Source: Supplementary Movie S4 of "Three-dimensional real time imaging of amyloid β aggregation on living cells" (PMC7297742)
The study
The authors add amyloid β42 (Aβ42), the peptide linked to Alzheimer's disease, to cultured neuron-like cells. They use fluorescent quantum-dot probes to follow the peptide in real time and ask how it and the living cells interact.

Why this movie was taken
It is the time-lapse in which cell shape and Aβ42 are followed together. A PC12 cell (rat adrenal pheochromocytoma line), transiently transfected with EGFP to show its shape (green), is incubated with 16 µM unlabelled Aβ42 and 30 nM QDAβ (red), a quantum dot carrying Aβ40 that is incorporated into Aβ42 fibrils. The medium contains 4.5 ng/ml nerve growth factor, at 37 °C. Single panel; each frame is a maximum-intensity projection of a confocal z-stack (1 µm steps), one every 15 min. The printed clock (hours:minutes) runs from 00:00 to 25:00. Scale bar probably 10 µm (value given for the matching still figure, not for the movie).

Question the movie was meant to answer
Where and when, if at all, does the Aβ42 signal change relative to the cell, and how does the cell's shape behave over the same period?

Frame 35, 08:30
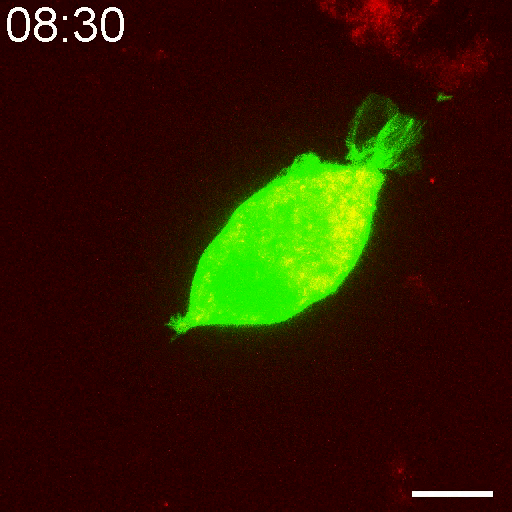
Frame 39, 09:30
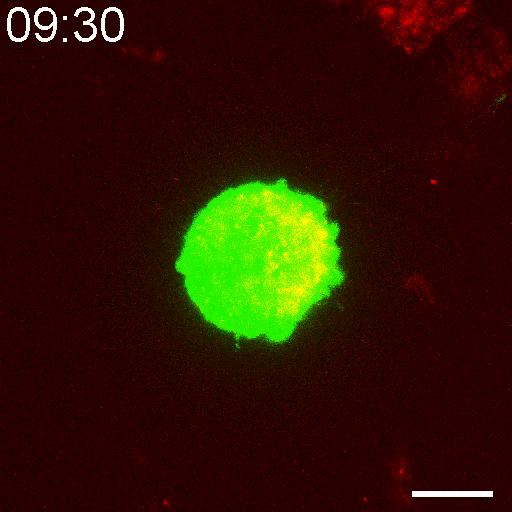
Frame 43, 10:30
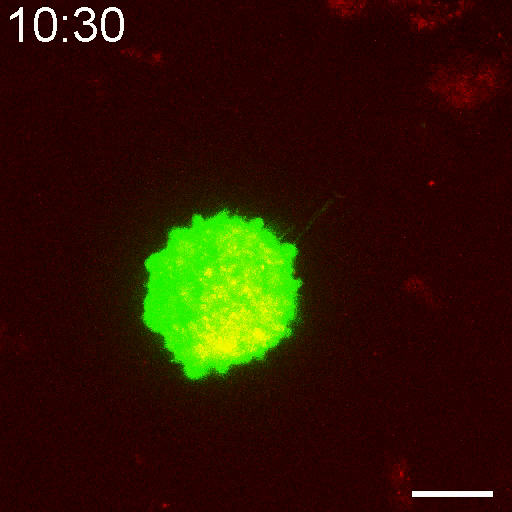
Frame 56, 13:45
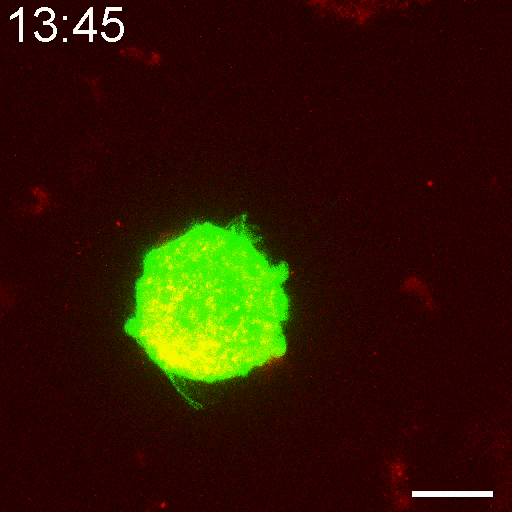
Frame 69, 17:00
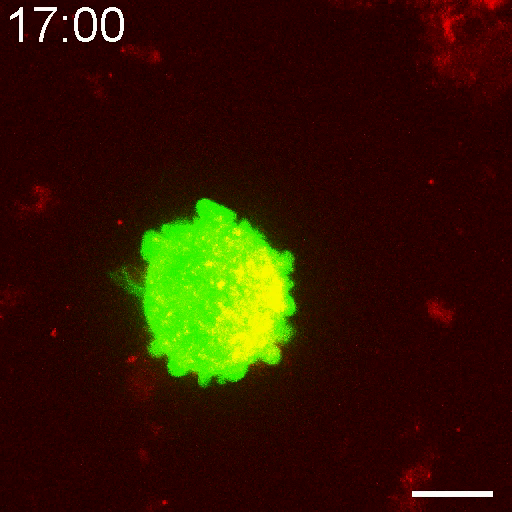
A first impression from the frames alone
Cell seems to leave a lasting Aβ footprint where its front was ruffling. Seen: a point-like QDAβ speck lies within or at the base of the ruffling fans at about 07:00–07:45 and is exposed at 08:30 when the body leaves. It holds almost the same position to 25:00. A hazy deposit appears just beyond the edge of the same fans at 07:45 and also persists for hours. Neither site shows an obvious deposit at 05:15. Inference: ruffling membrane may capture or concentrate Aβ and hand it to the substrate, so some deposits would record earlier cell activity. This would put cell-linked extracellular deposition before rounding, earlier than the summary states. Alternative: floating clumps (one passed at 05:30–05:45) settled there by chance.

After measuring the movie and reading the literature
No clear amyloid footprint behind one cell
Beside one ruffling cell two amyloid deposits appear and one stays put for 18 hours, but five of seven early deposits landed away from the ruffles and later cover is no higher where the cell had been, so a footprint laid down by the cell is not shown.

What would settle the question cannot be run here: the height and landing of each deposit, and a count over many cells. The cause is therefore untested; this is one cell and two objects.

The deposits are real. The bright speck is absent in 17 of 17 clear frames before frame 28, appears between 06:30 and 06:45 inside a fan, and keeps its place to 25:00 apart from a drift shared with two other specks. It does not move when the cell body covers it, and it is not bleed-through: it stays bright when the EGFP has gone. The same site had been covered by EGFP in six earlier frames with nothing left.

The haze differs. A clear patch moves and changes shape beside the cell edge in frames 28-31, then settles. It may have drifted in: a patch near noise lies 39 pixels from the cell at frame 27. It does not last to the end. At 15:15 red signal crosses that area; afterwards the site is empty and a brighter clump lies nearby.

The first reader inferred that the ruffles placed them. I compared ground the EGFP cell had covered with ground it had not. Deposits also arrived in never-covered ground at 07:15, 07:30 and 08:15. Of seven early objects, one lies under the recent fan area and two within 10 pixels of it; five do not (p = 0.46 and 0.16). For all ground ever swept there is no excess in five of five windows (threshold 10, p = 0.54-0.88). The measure works: planted specks are recovered 50 of 50 times, and the late ring round the cell is detected.

One result goes against this. At frames 35-41 the recent fan zone with its margin held more deposit, 1.67% against 0.50% (p = 0.098; lowest p 0.068). That zone contains the two objects that raised the question, and the excess is gone by frames 49-55 and reversed by 66-72. It is weak evidence, but with seven objects a modest effect of the fans cannot be excluded.

The paper reports aggregation on the cell surface near protrusions, husks after death, and aggregates joining in solution; Fig 4 already shows scattered deposits. Fixed aggregates form without cells in S8, in another buffer and dose. The nearest other paper I opened shows Aβ gluing endothelial cells to the plate, not deposition by ruffles.

Best reading, inferred: aggregates settle and stick across the field, and two landed by the ruffles. Whether fans briefly positioned the haze stays open. No other opened movie can test it.

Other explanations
(1) Ruffles concentrate Aβ and hand it to the substrate (first reader): about 10%. For: speck first seen in a fan; borderline early local excess. Against: 6 earlier frames with EGFP on the same site left nothing; the speck did not move when the body overran it; later windows show no excess and then a deficit.
(2) Fans catch or position an incoming clump, haze only: about 13%. For: it lies and shifts along the cell edge f29-30 and settles close by. Against: n = 1, no height, currents alone could do it.
(3) Bleed-through, noise or compression: below 3% for both objects, which persist without EGFP; the f27 patch may be noise.
(4) Already present: below 2% for the speck (17 clear frames without it).

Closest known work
PMC7297742 (source, opened): same cell; aggregation on the cell surface near protrusions and husks after death; differs in that no footprint of a living cell is claimed. PMC8685982 (opened, selected passages; nearest other paper): same QDAβ probe with brain endothelial cells; Aβ aggregates fix cells to the plate and the bound region does not come off. Same: Aβ firmly fixed at the substrate. Differs: anchoring and rupture, not deposits placed by ruffles. Abstract only: PMC7139405 (real-time 3D imaging of Aβ aggregation with quantum dots); PMC7617726 (migrasomes; membrane left by moving cells, no Aβ). What is left as new: only the untested idea that ruffles place Aβ on the substrate; no paper on it was found in seven searches.

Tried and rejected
Bleed-through or noise for the speck (rejected). Independent drift of the speck (only shared drift). Excess of deposit in swept ground: none for all swept ground; a borderline early one in the recent fan zone, later reversed. Persistent point specks: 1 in swept ground in each late window (~60,000 px); 1 (f35-54) and 5 (f55-74) in unswept ground (~127,000 px) after dropping clock-text hits; too few for a rate. Height from S5 (not readable). Footprints in S1, S3, S7 (not testable). S6 not opened (five-movie limit); Fig 5C too coarse. The mask uses EGFP only, so an unlabelled neighbour may have visited 'unswept' ground. Late deficits in swept ground may reflect where neighbour-linked clumps lie and are not claimed as an effect.

